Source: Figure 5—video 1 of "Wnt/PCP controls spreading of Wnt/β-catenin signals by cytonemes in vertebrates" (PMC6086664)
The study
The authors examine how signalling filopodia (cytonemes, thin actin-based cell protrusions) are regulated and what they do in Wnt signalling, using zebrafish embryos, cultured cells and mouse intestinal organoids. They focus on the ligand Wnt8a and the receptor tyrosine kinase Ror2.

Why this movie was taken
To follow tagged ligand and receptor together in a living embryo. mRNA injection produced a clone of cells expressing Wnt8a-GFP (green, the ligand) and Ror2-mCherry (red, the receptor, which also outlines cell membranes); overlap looks yellow. Cells outside the clone carry no label, so dark areas are not necessarily empty. One panel, a single confocal plane, so structures can leave focus. Imaged during gastrulation at 8 hours post fertilization for 20 min, one frame every 15 s according to the caption; the file holds more frames than this implies, so playback may be edited. No clock or scale bar is visible in the frames seen. A green arrow is drawn on at least the first frame; the caption does not explain it.

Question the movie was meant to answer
Where are Wnt8a and Ror2 in and around these cells, and how do the labelled structures change over time?

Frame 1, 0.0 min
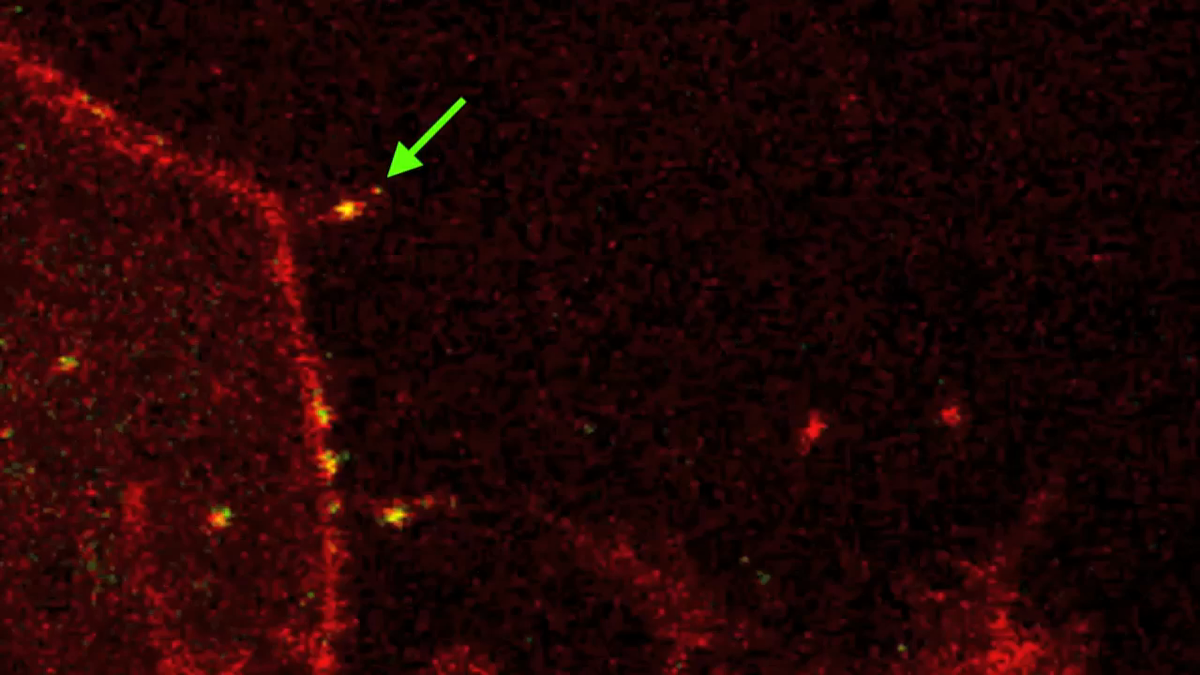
In the gastrulating zebrafish embryo, Wnt8a helps pattern the early tissue. It is lipid-modified and diffuses poorly through watery space, so producing cells need some means of delivering it. Earlier work in zebrafish showed that Wnt8a can travel on the tips of cytonemes, thin actin-based filopodia that touch neighbouring cells. Ror2, a single-pass receptor tyrosine kinase, is known from other systems to bind Wnts and act through the planar cell polarity branch, which reaches the actin cytoskeleton. Tagging both asks whether ligand and receptor meet in the source cell, and whether they travel out together.

At this moment the source cell carries Ror2 along its whole visible membrane, whereas Wnt8a is concentrated in a few puncta. Several sit on the membrane with Ror2, suggesting the two gather in shared clusters; others lie inside the cell, probably in secretory or endocytic vesicles. Two double-positive puncta, one at the arrow, lie just beyond the cell edge, each with a faint Ror2-labelled strand. These are probably parts of cytonemes whose shafts are dim or out of the focal plane, though released vesicles remain possible. The dark region probably contains unlabelled neighbours, potential receivers. Two Ror2 spots farther out show little Wnt8a, so Ror2-labelled structures do not all carry detectable ligand.

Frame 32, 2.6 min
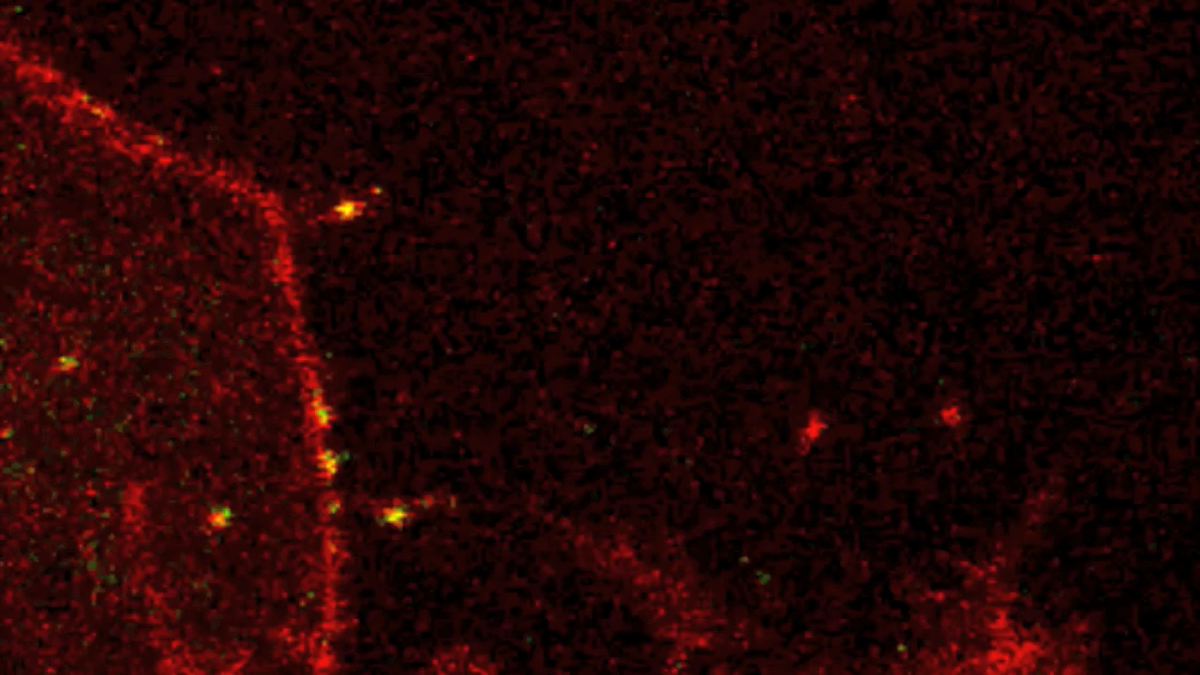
The source cell shows no change here, and this should not be read as stable cytonemes: even the random background speckle repeats, so the recording is almost certainly held on one image and little or no biological time has passed. Nothing can yet be said about how fast Wnt8a or Ror2 moves.

The hold does settle what the arrow means, because the authors caption the marked structure "Wnt Cytoneme". Its layout fits that reading. Faint Ror2-labelled membrane reaches from near the corner of the cell to the main Wnt8a-Ror2 cluster, and a smaller double-positive spot lies farther out along roughly the same line. Ligand and receptor therefore probably share one protrusion, with the bright cluster along it or near its tip. A still image cannot show whether the cytoneme is growing, retracting or already touching an unlabelled neighbour.

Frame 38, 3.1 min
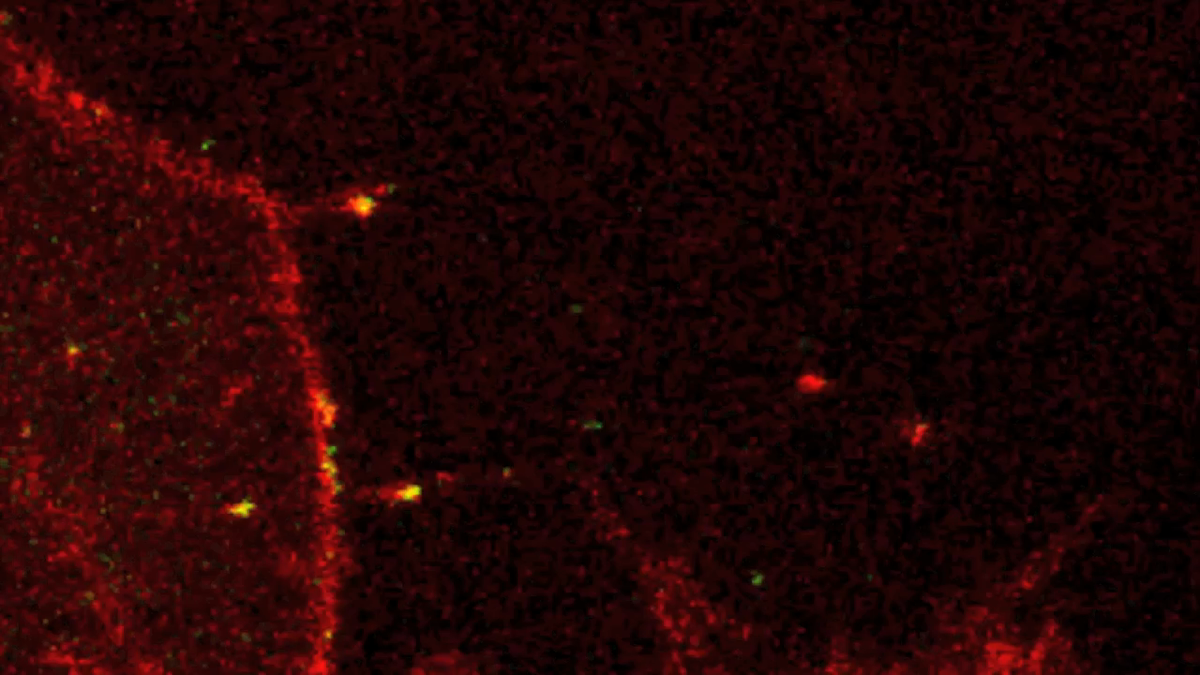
The source cell's cytoneme now has a visible attachment: a thin Ror2-labelled shaft runs from the cell corner to the Wnt8a-Ror2 cluster, making a released vesicle much less likely there. Cluster and smaller distal spot both sit slightly farther from the cell, with their spacing nearly unchanged. The protrusion has therefore probably extended or swung as a unit, rather than the cluster sliding along a fixed shaft. Actin polymerisation could drive this, but actin is unlabelled, and one new image cannot exclude tilting through the focal plane.

The second double-positive structure also lies farther out. Its Ror2 signal trails back toward the cell, with Wnt8a strongest at the outer end, so ligand and receptor overlap only partly, unless it moved between channel scans. Two membrane clusters persist near their earlier sites, consistent with possible assembly sites, while an internal punctum is probably the earlier one moved closer to the membrane. The distant Ror2 spots shifted in different directions, so tissue drift alone cannot explain the motion.

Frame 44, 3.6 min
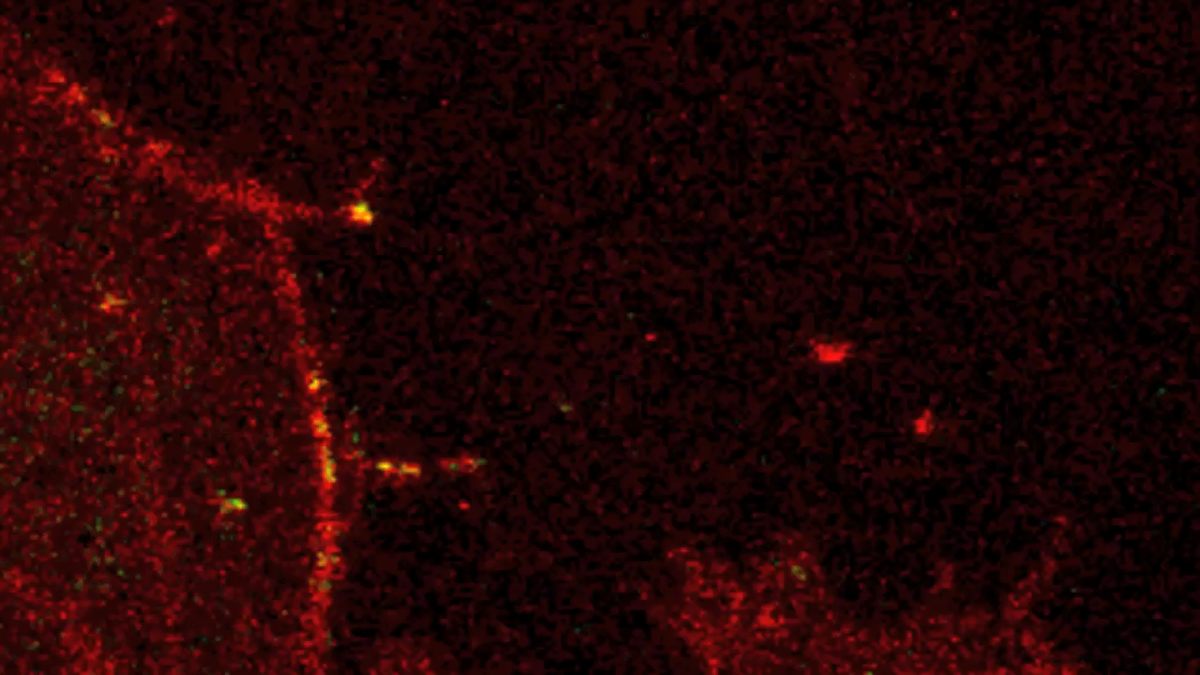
The source cell's second Wnt8a-Ror2 structure is now better explained as a cytoneme than a released vesicle. A thin Ror2-labelled shaft briefly linked it toward a double-positive membrane patch and ran well beyond its cluster; now the outer labelled stretch ends closer to the cell. The shaft has probably shortened or bent, though its end could have left the focal plane. Its cluster has become two adjoining double-positive spots, with another Ror2-rich segment carrying some Wnt8a farther out. Cargo may be spreading along the shaft, but motion during scanning could also stretch it.

At the corner, the main cluster stays nearly the same distance from the cell while a Ror2-labelled strand now angles away from it. Ligand and receptor therefore probably sit partway along a flexible cytoneme, which weakens my earlier idea that it moved as a rigid unit. Membrane clusters persist, consistent with local assembly sites. The two distant Ror2 spots remain without clear Wnt8a, and no transfer to a neighbour is visible.

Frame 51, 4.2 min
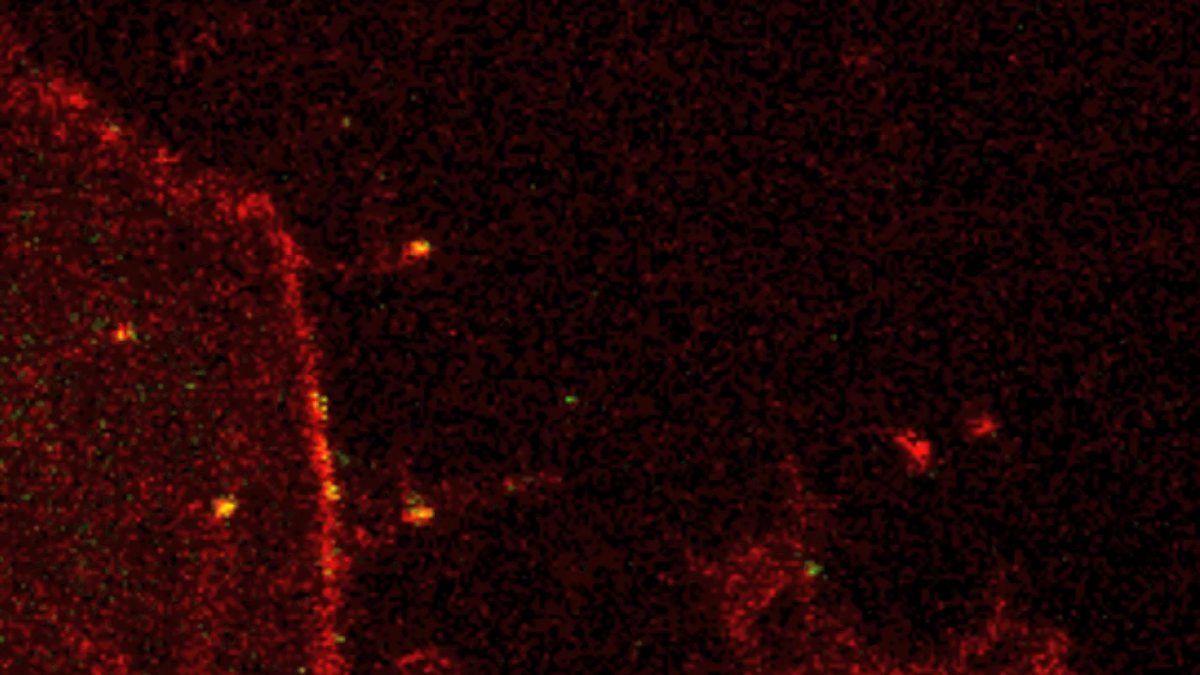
The source cell's corner cytoneme has probably lengthened: the main Wnt8a-Ror2 cluster moved from close to the cell to about half as far out again, while the membrane beneath it moved much less. A faint Ror2-labelled shaft still links them, and the strand beyond the cluster has gone, so the cluster now looks like the tip. This weakens my mid-shaft reading, although an outer segment may simply have left focus. Actin growth pushing the tip outward could explain this, as could outward cargo transport along the shaft.

At the second cytoneme, the two adjoining spots have become one compact cluster, so the earlier split may have been brief spreading or scan distortion. A dim Ror2 strand beside it now reaches farther out, consistent with re-extension or a second protrusion.

Membrane Wnt8a-Ror2 clusters persist. The labelled neighbour reshapes its ruffled edge, keeping a Wnt8a spot there; since it may make its own ligand, this does not show transfer.

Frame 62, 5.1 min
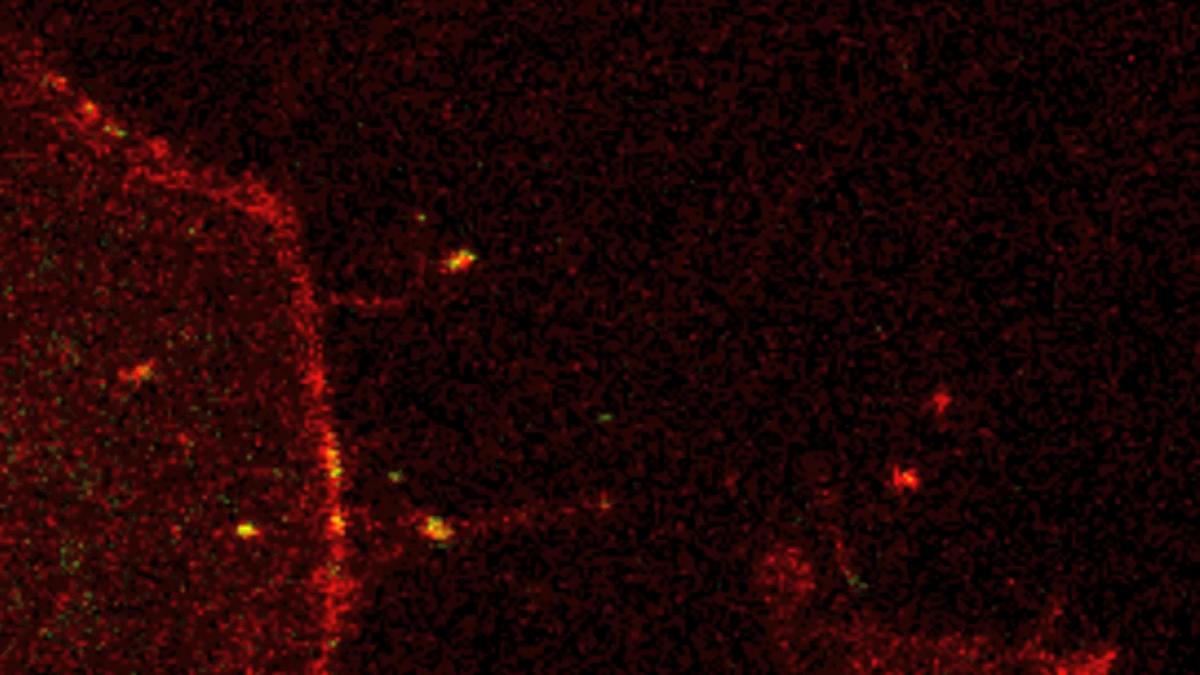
The source cell's second cytoneme extended, then probably pulled partly back, while its main Wnt8a-Ror2 cluster stayed nearly the same distance from the membrane. The Ror2-labelled shaft now passes from a double-positive membrane patch through the cluster and beyond, so last interval's dim strand was probably the outer part of this cytoneme, with the cluster partway along. At its longest, the shaft carried small Wnt8a-containing spots near its end. Actin assembly and disassembly at the tip could move it without moving the cluster, though the outer end may have tilted out of focus.

At the corner, the cluster moved outward faster than the membrane, on a bent shaft that now has a gap in its label. Further growth fits, but so does straightening, and the gap could be focus loss or early detachment.

A tiny Wnt8a spot with little Ror2, which had sat beside a membrane cluster, now stands clear of the membrane between the cytonemes. This may be ligand leaving the source cell without Ror2, though a protrusion too dim to see could carry it. Another Wnt8a-only spot farther out has been present since the first image. In other zebrafish work, released Wnt8a puncta sat mostly on receiving-cell membranes (PMC3888416), but here neither spot can be assigned to a neighbour.

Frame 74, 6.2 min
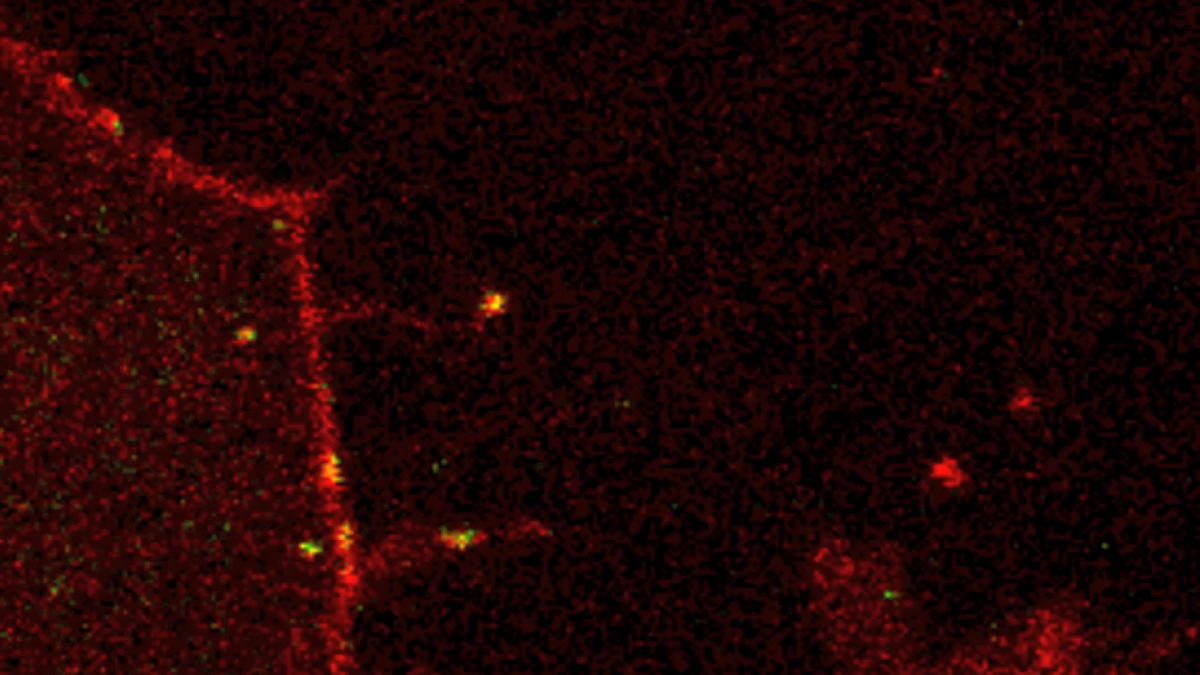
The source cell's two cytonemes now behave in opposite ways, so each is probably controlled locally. At the corner, the Ror2-labelled shaft reappears as a nearly continuous line to the Wnt8a-Ror2 cluster, so the earlier gap was probably focus loss rather than detachment. The cluster stays at the visible tip and ends about an eighth farther from the membrane while the shaft bows and relaxes, which fits slow actin-driven tip growth on a flexible shaft, though straightening could contribute.

The second cytoneme's Ror2-labelled stretch beyond its cluster shortened by about half, while the cluster itself edged outward. Tip actin disassembly could shorten it without carrying this cargo back, but the end may have tilted out of focus.

Inside the cell, two double-positive puncta moved much closer to the membrane, and the membrane shifted far less. They may be secretory or recycling vesicles bringing ligand and receptor to the surface, but cytoplasmic flow is possible and no fusion is visible.

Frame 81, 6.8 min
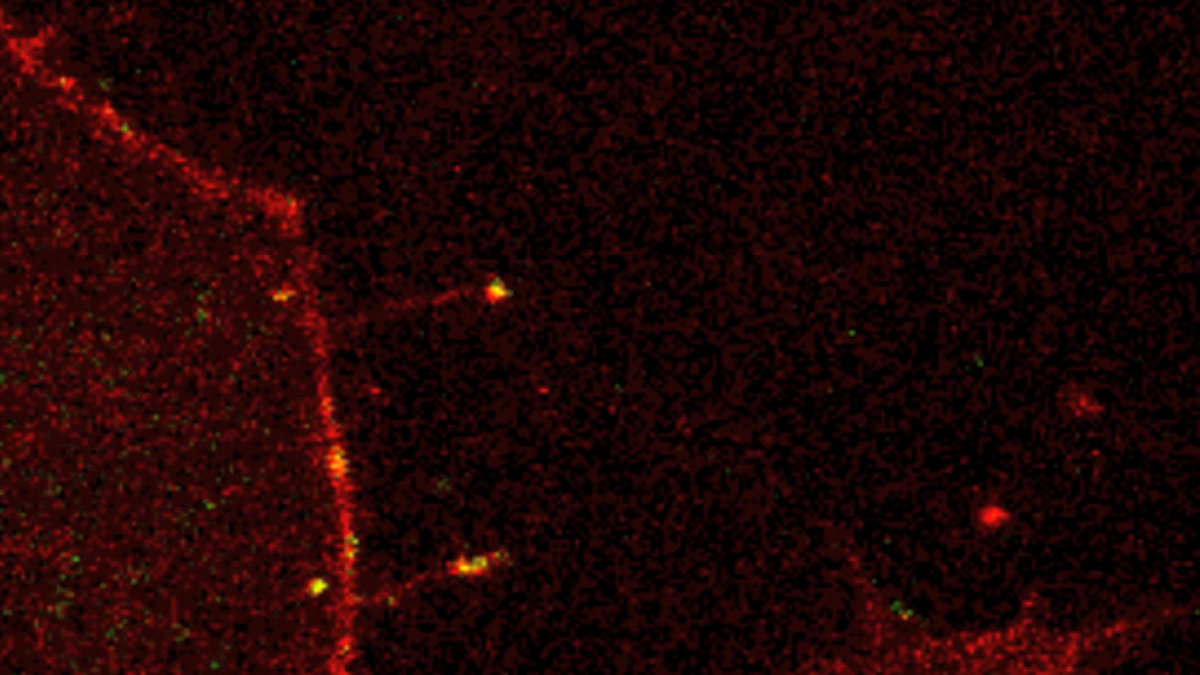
The source cell's two cytonemes are both straightening, but only the second is clearly getting shorter. At the corner, the bowed Ror2-labelled shaft becomes almost straight while the Wnt8a-Ror2 cluster at its tip stays about as far from the membrane. Tension along the shaft could do this without tip growth, so straightening may have contributed more to the earlier advance than I allowed.

In the second cytoneme, the stretch beyond the cluster shrinks again by about half while the cluster edges outward, leaving cargo near the visible tip. Loss of tip actin fits, though focus could hide the end. The shaft's base has shifted along the membrane much farther than the double-positive patch, so that patch is probably not its fixed root.

One internal double-positive punctum more than halves its distance to the membrane, mostly late in the interval. The other only slides alongside it, which weakens simple outward delivery for both. No fusion or transfer is visible.

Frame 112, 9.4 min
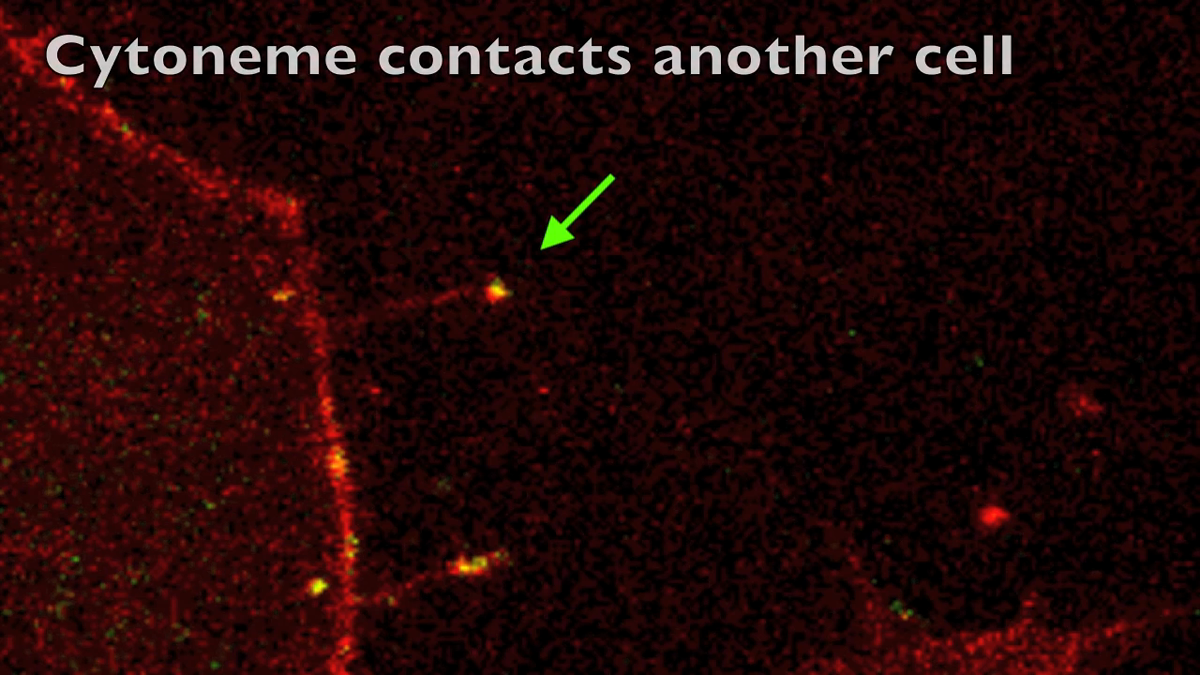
The source cell shows no biological change here: even the background speckle repeats, so this is another held image, and the steady tip is not evidence of a long-lasting contact.

The authors' label, "Cytoneme contacts another cell", does give the corner cytoneme's position a likely meaning. Its Wnt8a-Ror2 cluster would be resting against an unlabelled neighbour, whose membrane cannot be seen. The straightening just before the hold fits this, since a tip that sticks to a neighbour could put the shaft under tension, although a free cytoneme can also straighten.

In earlier zebrafish work, Wnt8a-bearing cytoneme tips reaching a receiving cell were linked to Wnt receptor clustering and signalling there. Here ligand and Ror2 remain together at the tip, still joined by the Ror2-labelled shaft, so contact may have been made but no handover is visible. Later separation of the cluster from the shaft would support delivery.

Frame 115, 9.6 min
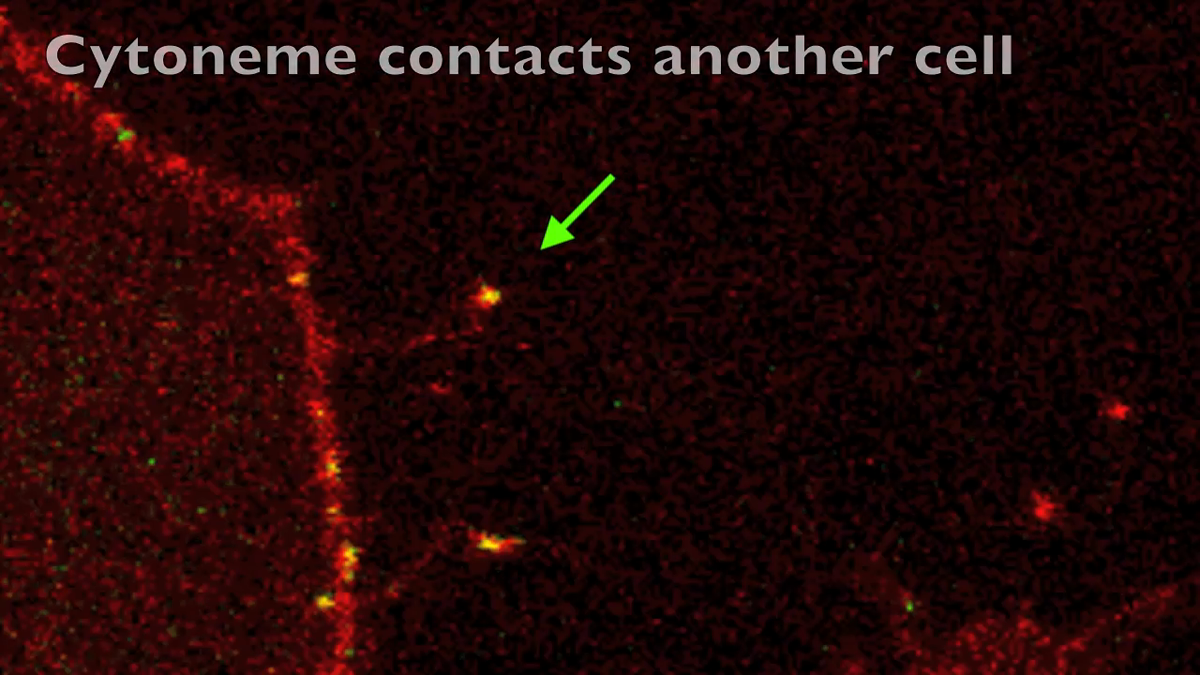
The source cell's corner cytoneme slackens while its Wnt8a-Ror2 tip hardly moves. The Ror2-labelled shaft, nearly straight during the hold, now sags and turns sharply near its outer end, and its base has shifted along the membrane. A tip stuck to the unlabelled neighbour could stay put as tension falls, so this modestly supports contact. A small label gap beside the cluster could be early separation, but the gap seen earlier closed again, so focus is just as likely. Ligand and receptor remain together, with no visible handover.

The second cytoneme's cluster moves outward on a bowed, dim shaft, with Ror2 reaching just past Wnt8a. Its recent shortening has therefore stopped, perhaps through renewed tip growth.

The upper internal double-positive punctum now overlaps the membrane, while the lower remains just inside. Docking of a secretory or recycling vesicle would fit, but a single plane cannot show fusion. The two distant Ror2 spots moved much farther than the corner tip, still without clear Wnt8a.

